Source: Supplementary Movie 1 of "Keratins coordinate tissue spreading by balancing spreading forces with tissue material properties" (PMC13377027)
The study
The authors examine epiboly, when the enveloping cell layer (EVL), a thin surface epithelium, spreads over the large yolk cell. They test what keratin intermediate filaments do in this process, using live imaging, genetic perturbation, tissue mechanics and modelling.

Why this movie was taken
It is part of the basic description of keratin in unperturbed Tg(krt18:Krt18GFP) embryos, which express GFP-tagged keratin 18 under its endogenous promoter. Brighter green to yellow-white means more GFP signal. Lateral view. Left: whole embryo, scale bar 100 µm; right: close-up of cells, scale bar 30 µm. The legend seems to swap the panel names, and does not say whether both panels show the same embryo. Frames are 11.25 min apart. The printed clock (h:min:s) runs from 04:00:00 to 08:18:48 and appears to be hours post fertilisation; the legend gives 4 to 9.5 hpf.

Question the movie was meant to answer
Where is keratin 18 found during epiboly, how is it arranged within cells, and does its amount or arrangement change over time?

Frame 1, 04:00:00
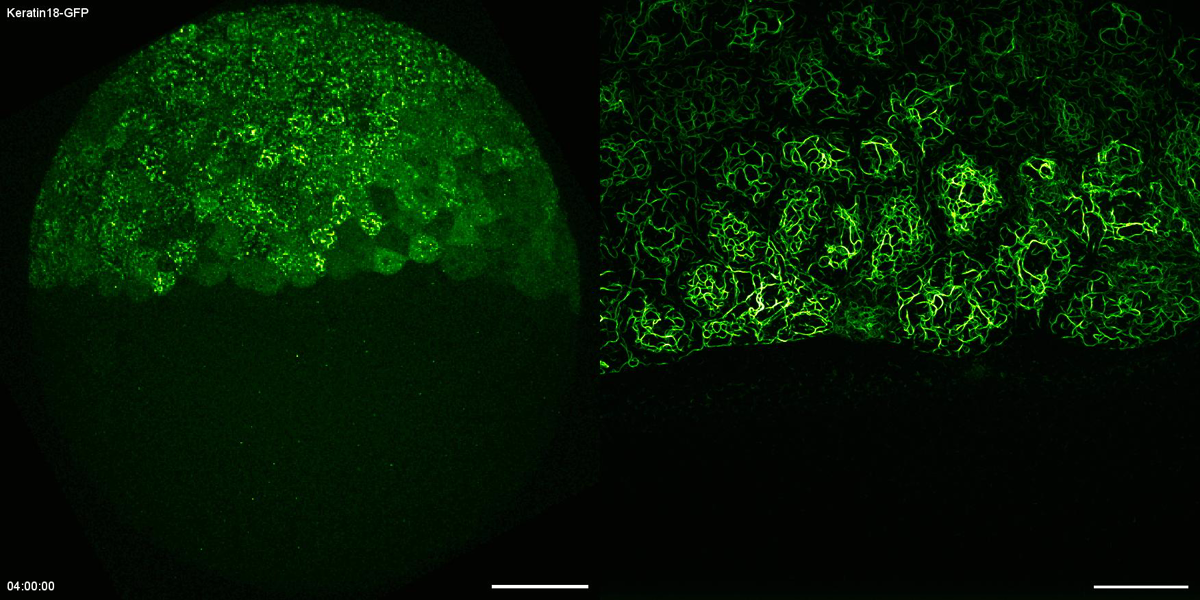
The embryo is a cap of cells on one large yolk cell. The cap's surface is the EVL, a one-cell-thick epithelium over the deep cells. Its margin attaches to the yolk syncytial layer (YSL), the yolk cell's nucleated rim. During epiboly, actomyosin in the YSL is known to pull this margin toward the vegetal pole, so EVL cells must flatten and stretch without tearing. Keratin 18, a type I keratin, co-polymerises with type II partners into tough, extensible filaments, which in epithelia generally anchor at desmosomes. The movie asks where this network forms and whether it is strengthened or rearranged as the tissue spreads.

At 4 hpf, the EVL still covers only about the animal half, and epiboly is just starting. Its cells already make keratin 18, but unevenly: some carry bright filament clumps, while many neighbours, especially at the margin, show mostly diffuse GFP, sometimes around a dark nucleus. That diffuse signal probably reflects soluble keratin or filaments too fine to resolve at this scale. At higher magnification, cells up to the margin contain open, curved meshworks, some forming rings probably around the nucleus. Dark gaps separate many of these networks, suggesting limited filament coupling across borders. The yolk cell shows almost no keratin signal, apart from a very faint line of specks roughly 10 to 15 µm beyond the margin in the close-up, probably a little keratin in the YSL.

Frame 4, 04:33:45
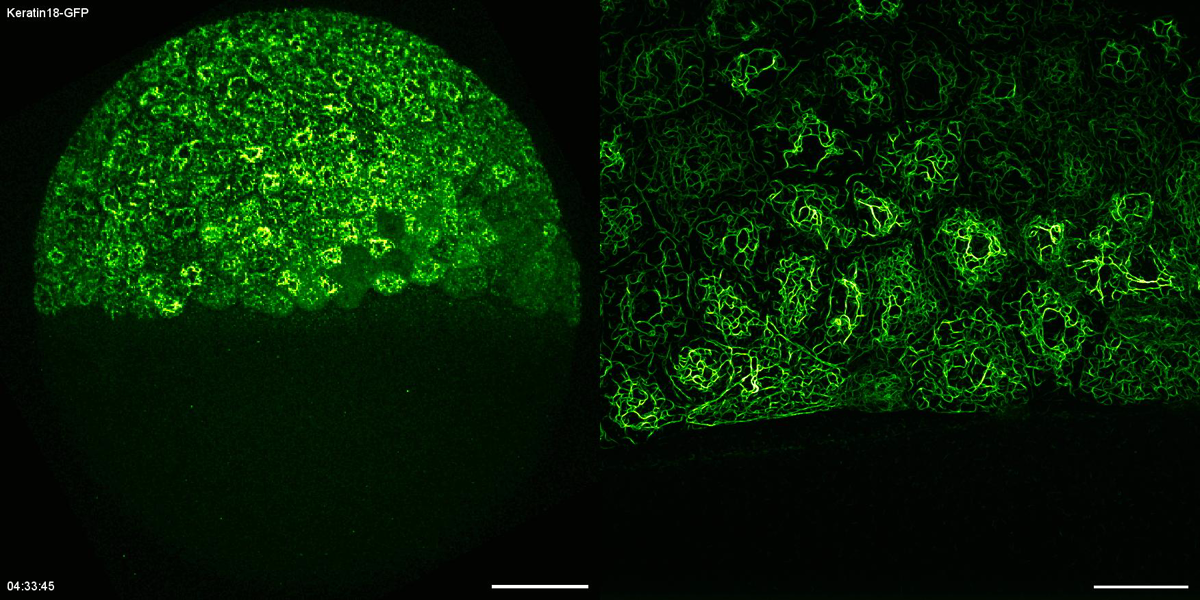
The EVL is building up its keratin 18 network as epiboly begins, and its margin has advanced roughly 20 to 25 µm toward the vegetal pole. Across the whole embryo, cells that held mostly diffuse GFP or small clumps now show brighter meshes and rings. This probably reflects new synthesis plus assembly of soluble keratin into filaments, which GFP intensity alone cannot separate. The rise is uneven: a patch of marginal and near-marginal cells still lags, so cells do not switch in step.

Within individual cells the bright central rings persist, while a finer mesh fills in around them and reaches further toward the cell edge. Thin filaments now trace several borders, narrowing some of the earlier gaps, and a wedge-shaped marginal cell has gained long, straight filaments along its sides and its yolk-facing edge. Tension at the margin may be aligning these filaments, though cell shape could also guide them. The close-up cells do not brighten clearly, so there the change is mainly one of arrangement.

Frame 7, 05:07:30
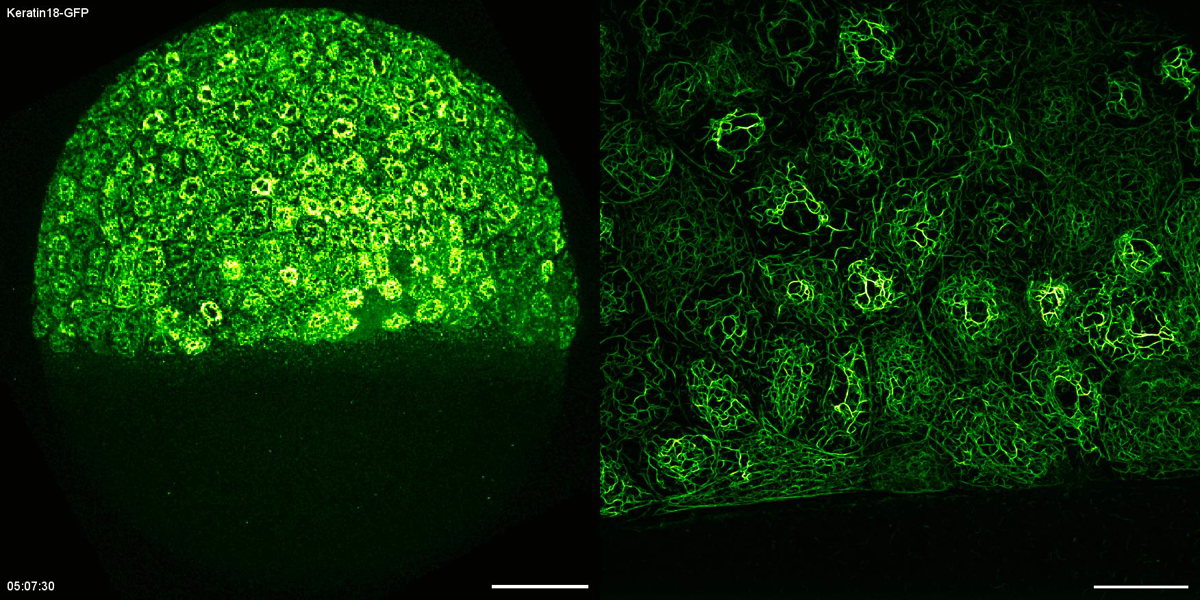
The EVL is turning scattered keratin 18 assemblies into a sheet-wide network while its margin speeds up, advancing another 35 to 45 µm in the whole embryo and about 25 µm in the close-up. Across the whole embryo, most cells now carry a distinct ring around a dark centre, probably a perinuclear cage, joined to a mesh filling the cytoplasm. Several cells that lagged have become filamentous, yet a few near the margin still hold diffuse GFP, so network assembly remains cell-specific. Rising signal probably combines new synthesis with polymerisation.

In the close-up, neighbouring cells move vegetally together, keeping their arrangement. Their thick filaments persist mainly as central rings, while finer filaments extend into formerly empty borders. Such reach could let keratin share load between cells, though desmosomal attachment is not visible. Marginal filaments still run largely parallel to the leading edge, consistent with tension or cell elongation guiding them.

The faint speckled line beyond the EVL margin draws closer, from about 10 µm to about 3 µm ahead of it, as the speckled band in the whole embryo brightens. A discrete line across a dark gap is hard to explain by scattered light alone, so a little YSL keratin being overtaken by the margin is the likelier reading.

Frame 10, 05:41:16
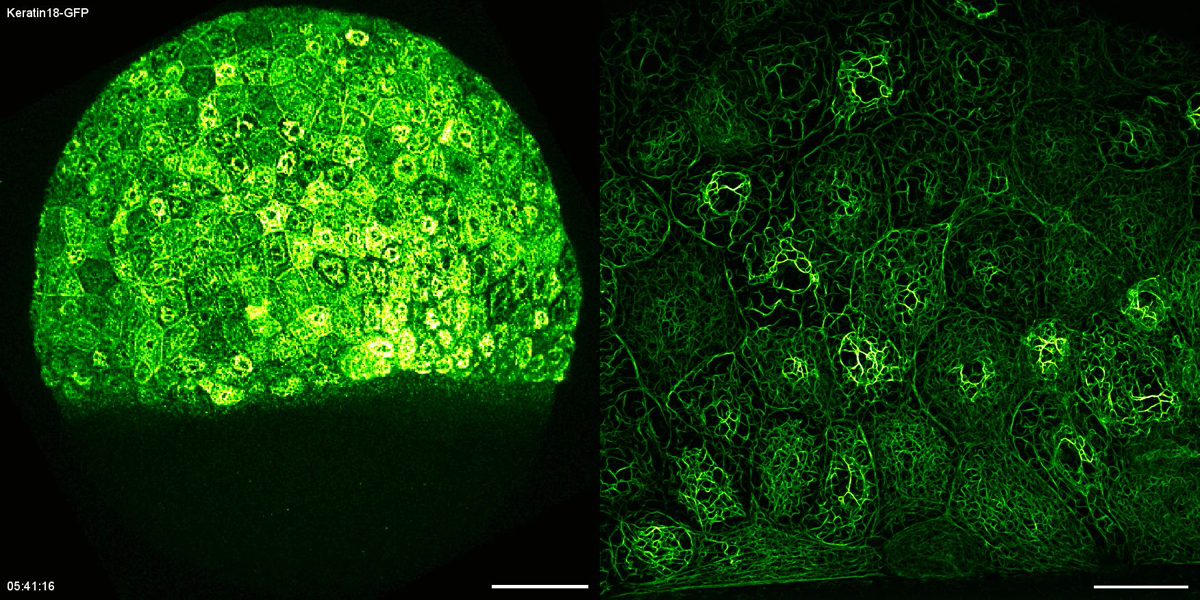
The EVL cells are adding a peripheral keratin system to their perinuclear cages while the sheet spreads faster. The margin advances about 45 to 50 µm in 34 minutes, more than in earlier intervals. In the close-up, cells near the margin move vegetally about 1.5 to 2 times as far as those higher up, widening their spacing by roughly 10% along the animal-vegetal axis, so the tissue is stretching as well as moving.

Curved filament bundles now outline many cells, and some border lines run past several neighbours. Across the embryo, rising keratin 18 fills the cytoplasm and reveals a polygonal mosaic, making the rings less dominant. Bundles probably form as the network reaches the cortex and anchors at desmosomes, perhaps encouraged by tension. Coupling remains incomplete: some cells still have dark gaps around their meshwork, and brightness varies between neighbours.

The diffuse marginal patch narrows and disappears, either because its cells assemble filaments or because neighbours crowd in. The faint speckled band stays with the margin and brightens. Its earlier appearance as a separate line favours some YSL keratin, with scattered light from the brightening EVL possibly adding to it.

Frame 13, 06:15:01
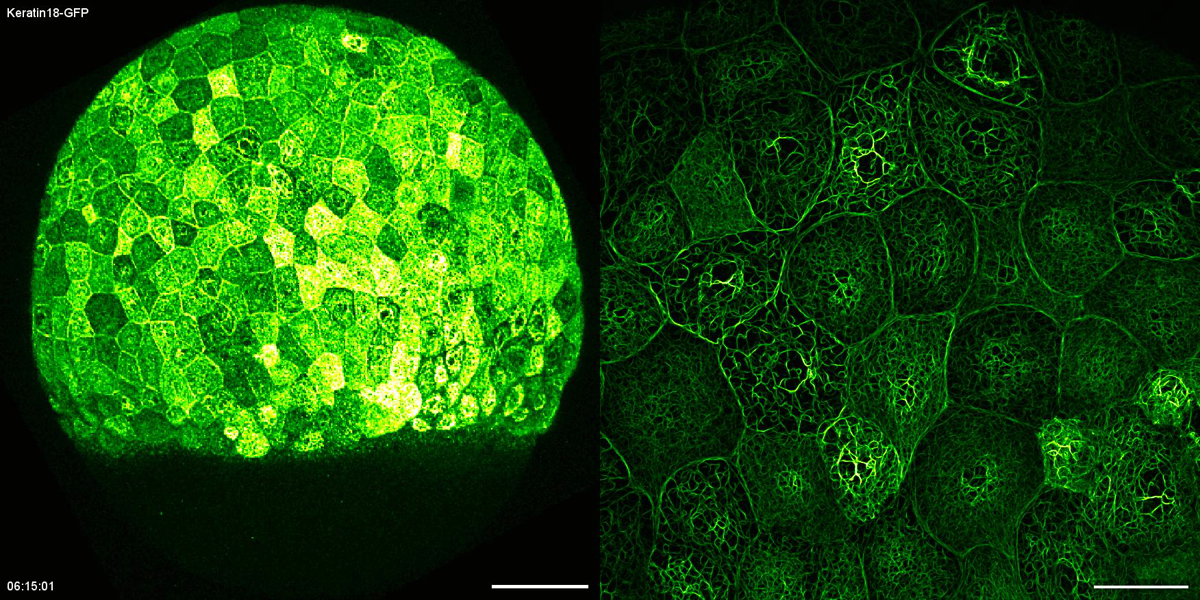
The EVL cells have closed most of the gaps in their keratin network, each gaining a smooth peripheral rim. In the close-up, curved, broken outlines become nearly continuous polygons, and the cytoplasmic mesh becomes finer and more even as many thick perinuclear rings thin out. This resembles the rim-and-spoke layout known in other epithelia, where a rim links desmosomes and could spread load through the sheet. Filaments may be moving outward from the rings, or new ones may be assembling at the cortex.

The whole embryo brightens, but cells differ more clearly: bright polygons sit beside dark ones. Expression differences probably contribute, though small apical areas may also concentrate keratin, as in compact, bright close-up cells. One marginal region lags, with rings still separated by dark gaps.

The margin advances roughly 50 to 55 µm, sustaining its faster pace. Close-up cells again separate by about 10% along the animal-vegetal axis, so rims form while the tissue stretches, though this does not show that stretch causes them.

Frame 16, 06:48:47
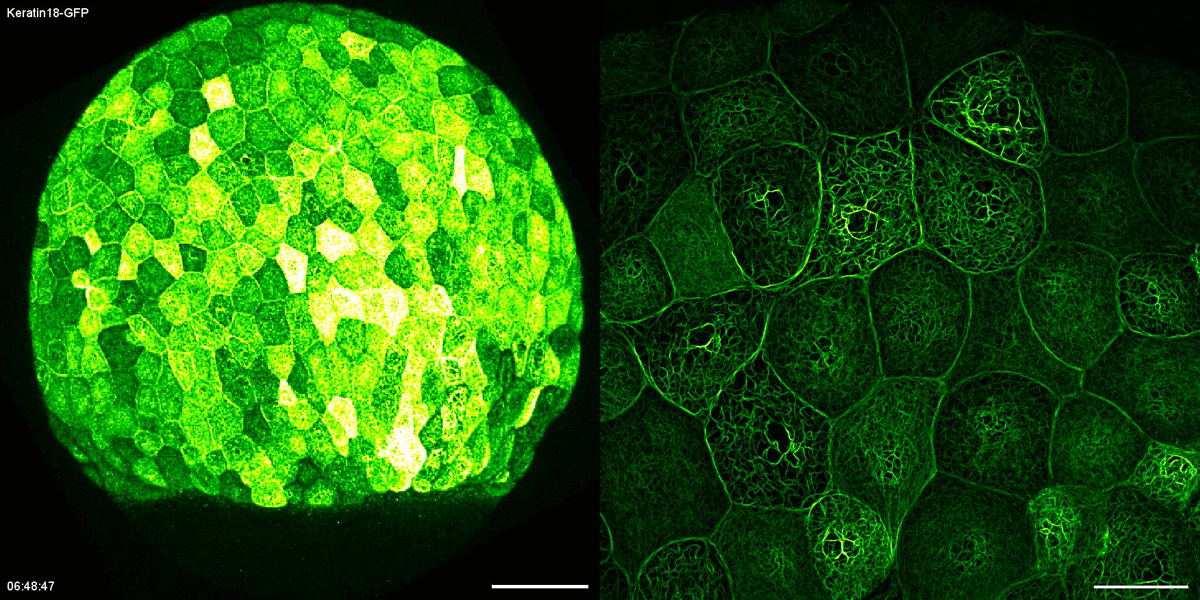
The EVL is now thickening and filling in its keratin network rather than building a new layout, while its margin advances another 50 µm or so, holding its pace. In the close-up, the peripheral rims persist as cells shift vegetally, and cells that had the coarsest networks catch up: one with large holes gains a denser, finer mesh, and the triangular cell near the top fills much of the gap between its thick ring and its border. Added filament or branching and redistribution from the rings could both contribute.

Some EVL cells also divide while the sheet is stretched. On the animal half, two small daughters appear at 06:26 and another pair at 06:48, each joined at a bright keratin-rich node, probably where filaments are gathered at the cleavage site. Keratin therefore stays filamentous enough to outline both daughters through cytokinesis.

Across the embryo, keratin 18 signal keeps rising, probably through continued synthesis. Already bright cells become brightest, which preserves the mosaic and points to lasting cell-to-cell differences in expression, although near-saturation now hides their filaments. The lagging marginal region shrinks as its cells fill their dark gaps, so it was delayed rather than unable to assemble keratin. Close-up cells lower down again move farther than those above, separating by about 7%; the network therefore gets denser under continuing stretch instead of thinning out.

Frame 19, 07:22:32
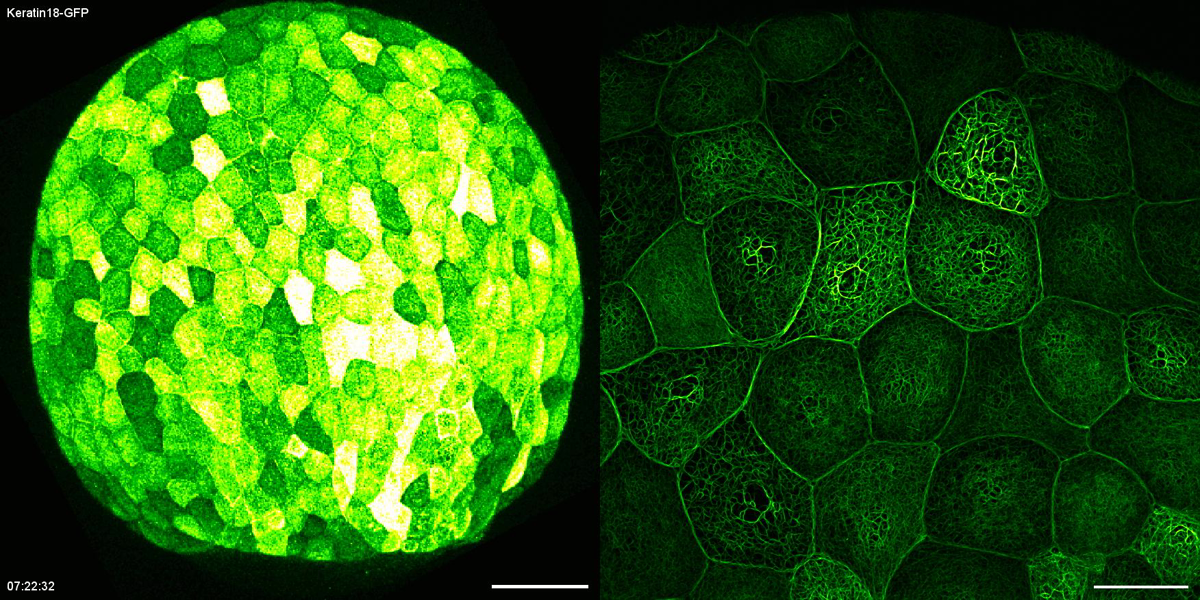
The EVL is now closing over the lower yolk: its margin advances another 50 to 55 µm, probably more along the curved surface, while its circumference shrinks. Some cells near the margin lengthen along the animal-vegetal axis and narrow, as one bright cell does by roughly 15%. Vegetal pull and circumferential narrowing probably act together here; in other work on zebrafish epiboly, some marginal EVL cells change shape and leave the leading row (PMC8034978).

Keratin 18 keeps accumulating, and the brightening cytoplasm now masks many rims in the whole embryo. Persistent dark cells suggest lasting expression differences. The delayed marginal region fills in further, though one small cell remains a bright outline around a sparse interior. On the animal half, the newest daughter pair spreads again and the bright node between them fades, so the keratin gathered at division is only briefly concentrated.

In the close-up, the triangular cell completes its mesh out to the rim, and its brighter neighbour densifies around a persistent ring. Other cells keep a fine, even mesh, so network texture still differs between cells. Lower cells there separate from upper ones by only about 4%, whereas cells across the lower half of the whole embryo still separate by about 12%. Stretch has therefore eased in the close-up patch, not in the sheet as a whole.

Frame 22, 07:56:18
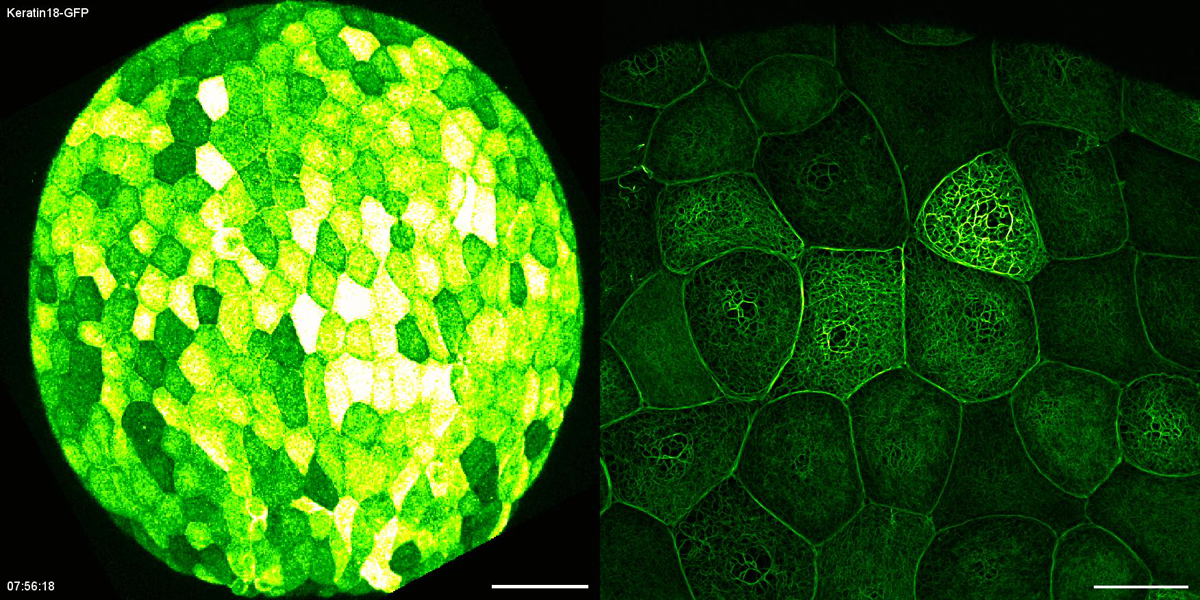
The EVL is wrapping round the vegetal end, and its lower cells take most of the remaining deformation. Cells just above the equator move roughly 25 to 35 µm vegetally, but cells near the margin move 55 to 60 µm, so the lower sheet still lengthens. The margin now reaches the edge of view, so its speed can no longer be read. Within a strip of bright cells, the contact between two narrows to a point as flanking neighbours close in, fitting intercalation as the margin's circumference shrinks. Another small bright cell is squeezed from a square to a thin, pointed sliver.

EVL cells are still dividing at this late stage. A large cell on the animal half splits into two compact, brighter daughters by 07:34, which stay joined at a bright node. By 07:56 a long, keratin-poor cell has pinched into two small cells linked by a thin dark neck, splitting along its animal-vegetal long axis, and a further pair forms near the margin. In the EVL, such divisions are known to align preferentially with that axis and to relieve tissue stress, and daughters can stay linked by a cytokinetic bridge for about 26 minutes (PMC8034978). Daughters keep their parent's bright or dark keratin level, so division can help build the mosaic.

In the close-up, cells shift together by about 20 µm and separate by only about 3%. Rims and central rings persist, while the four-sided central cell gains a denser, more even mesh. Keratin 18 signal rises only modestly, though bright cells are near saturation.

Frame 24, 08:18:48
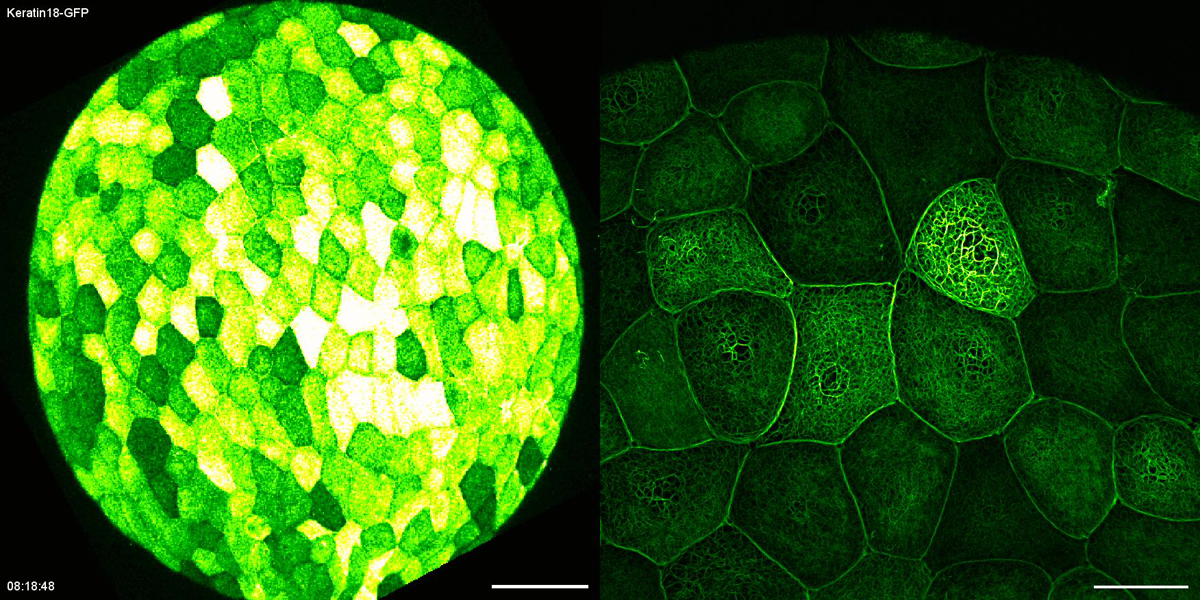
The EVL keeps stretching while its cells make their keratin 18 network finer and more uniform. Across the embryo, cells near the animal side barely move, whereas the bright row below the equator travels about 20 to 25 µm vegetally, so the tissue between them lengthens. In the close-up, lower cells move about 13 µm and upper ones only 8 to 11 µm, so stretch continues there at a low level.

The four-sided and triangular cells fill their meshes with more fine filaments, and the four-sided cell's ring becomes less prominent. Keratin may be passing from ring to mesh, or new filament may be forming around it. Rims stay continuous through the movement, as expected if they remain anchored.

The cells that divided settle back into the sheet. The two keratin-poor daughters are now distinct cells: both have widened since they were linked, and bright neighbours close in between them. The pair of bright daughters also remains at the surface, broader and less compact, so neither pair was lost, and the local brightness at their junction was probably keratin concentrated by division. The small sliver-shaped cell near the vegetal end also persists as a wedge. Overall signal changes little, and the bright-dark mosaic persists. The movie ends before the yolk is seen to be enclosed.

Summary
The EVL spreads as a continuous surface sheet. Its margin is known to be pulled vegetally by actomyosin in the YSL, while its cells build an internal keratin 18 network. At 04:00, cells hold clumps, open meshworks or diffuse GFP, with dark gaps between many networks. By 05:07, most carry a ring, probably perinuclear, and finer filaments reach towards their borders. From about 05:41 to 06:15, peripheral bundles become nearly continuous polygonal rims, giving a rim-and-mesh layout that probably anchors at desmosomes. Afterwards the cells mainly fill in their meshes, while rims persist through movement and stretching.

The margin advances roughly 270 µm in projection by 07:22, speeding up from about 25 µm per 34 minutes at first to about 50 µm from 05:07 onward, and then leaves view. Near the vegetal end, cells lengthen and narrow, and neighbours squeeze in along a strip of bright cells. Some EVL cells divide while the sheet spreads (06:26, 06:48, 07:34, 07:56), with bright keratin nodes between several daughter pairs. Keratin thus accumulates and reorganises as the tissue deforms. That fits mechanical reinforcement, but the movie measures neither force nor stiffness. It ends at 08:18:48 with yolk enclosure unseen.

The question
The movie answers the question partly. Location is clear: keratin 18 is strongest in the EVL and nearly absent over uncovered yolk. A faint speckled line lies just beyond the margin from 04:00 and is overtaken by it by about 05:30. In the close-up a dark gap separates it from the EVL, which favours a little YSL keratin over scattered light alone. Arrangement also clearly changes, from patchy meshes (04:00) to rings with finer filaments (05:07), rims (06:15) and denser, more even meshes (07:22, 08:18).

Amount is less certain. Whole-embryo GFP rises roughly fourfold on the display from 04:00 to 07:22, probably through synthesis, but display scaling, bright cells near saturation and GFP maturation hinder measurement. The close-up does not brighten in parallel: its mean signal falls slightly, then recovers, as thick filaments give way to finer ones. It loses the margin after 05:41, so late marginal filaments are not resolved.

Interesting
1. Bright and dark cells keep their identities, including a bright pair near the animal pole from 05:41 to 08:18, and some bright cells are contiguous. Daughters of one bright and one dark cell keep the parent's level, so division may build such patches. The origin could be inherited expression states or transgene variegation. I am confident of the persistence, not the cause. Lineage tracing with endogenous krt18 mRNA and protein staining would distinguish these.

2. Neighbours in the same stretched region keep different textures: the triangular cell has a coarse mesh, while others are fine and even. Keratin dose, partner choice or filament turnover could explain this, and stiffness might differ too. I am confident of the difference, unsure of its meaning. Single-cell FRAP, partner labelling and indentation would test it.

3. EVL cells divide even late in the movie, and a bright keratin node often joins the new daughters before they spread again. One elongated dark cell splits along its animal-vegetal long axis. EVL division has been described as negligible beyond about 60% epiboly (PMC13139408), so these late divisions stand out. I am confident that they are divisions, less so that filaments are actively gathered at the cleavage site rather than crowded there. Live nuclear and membrane markers with keratin and myosin would test this, and show whether division axes follow tissue stretch.

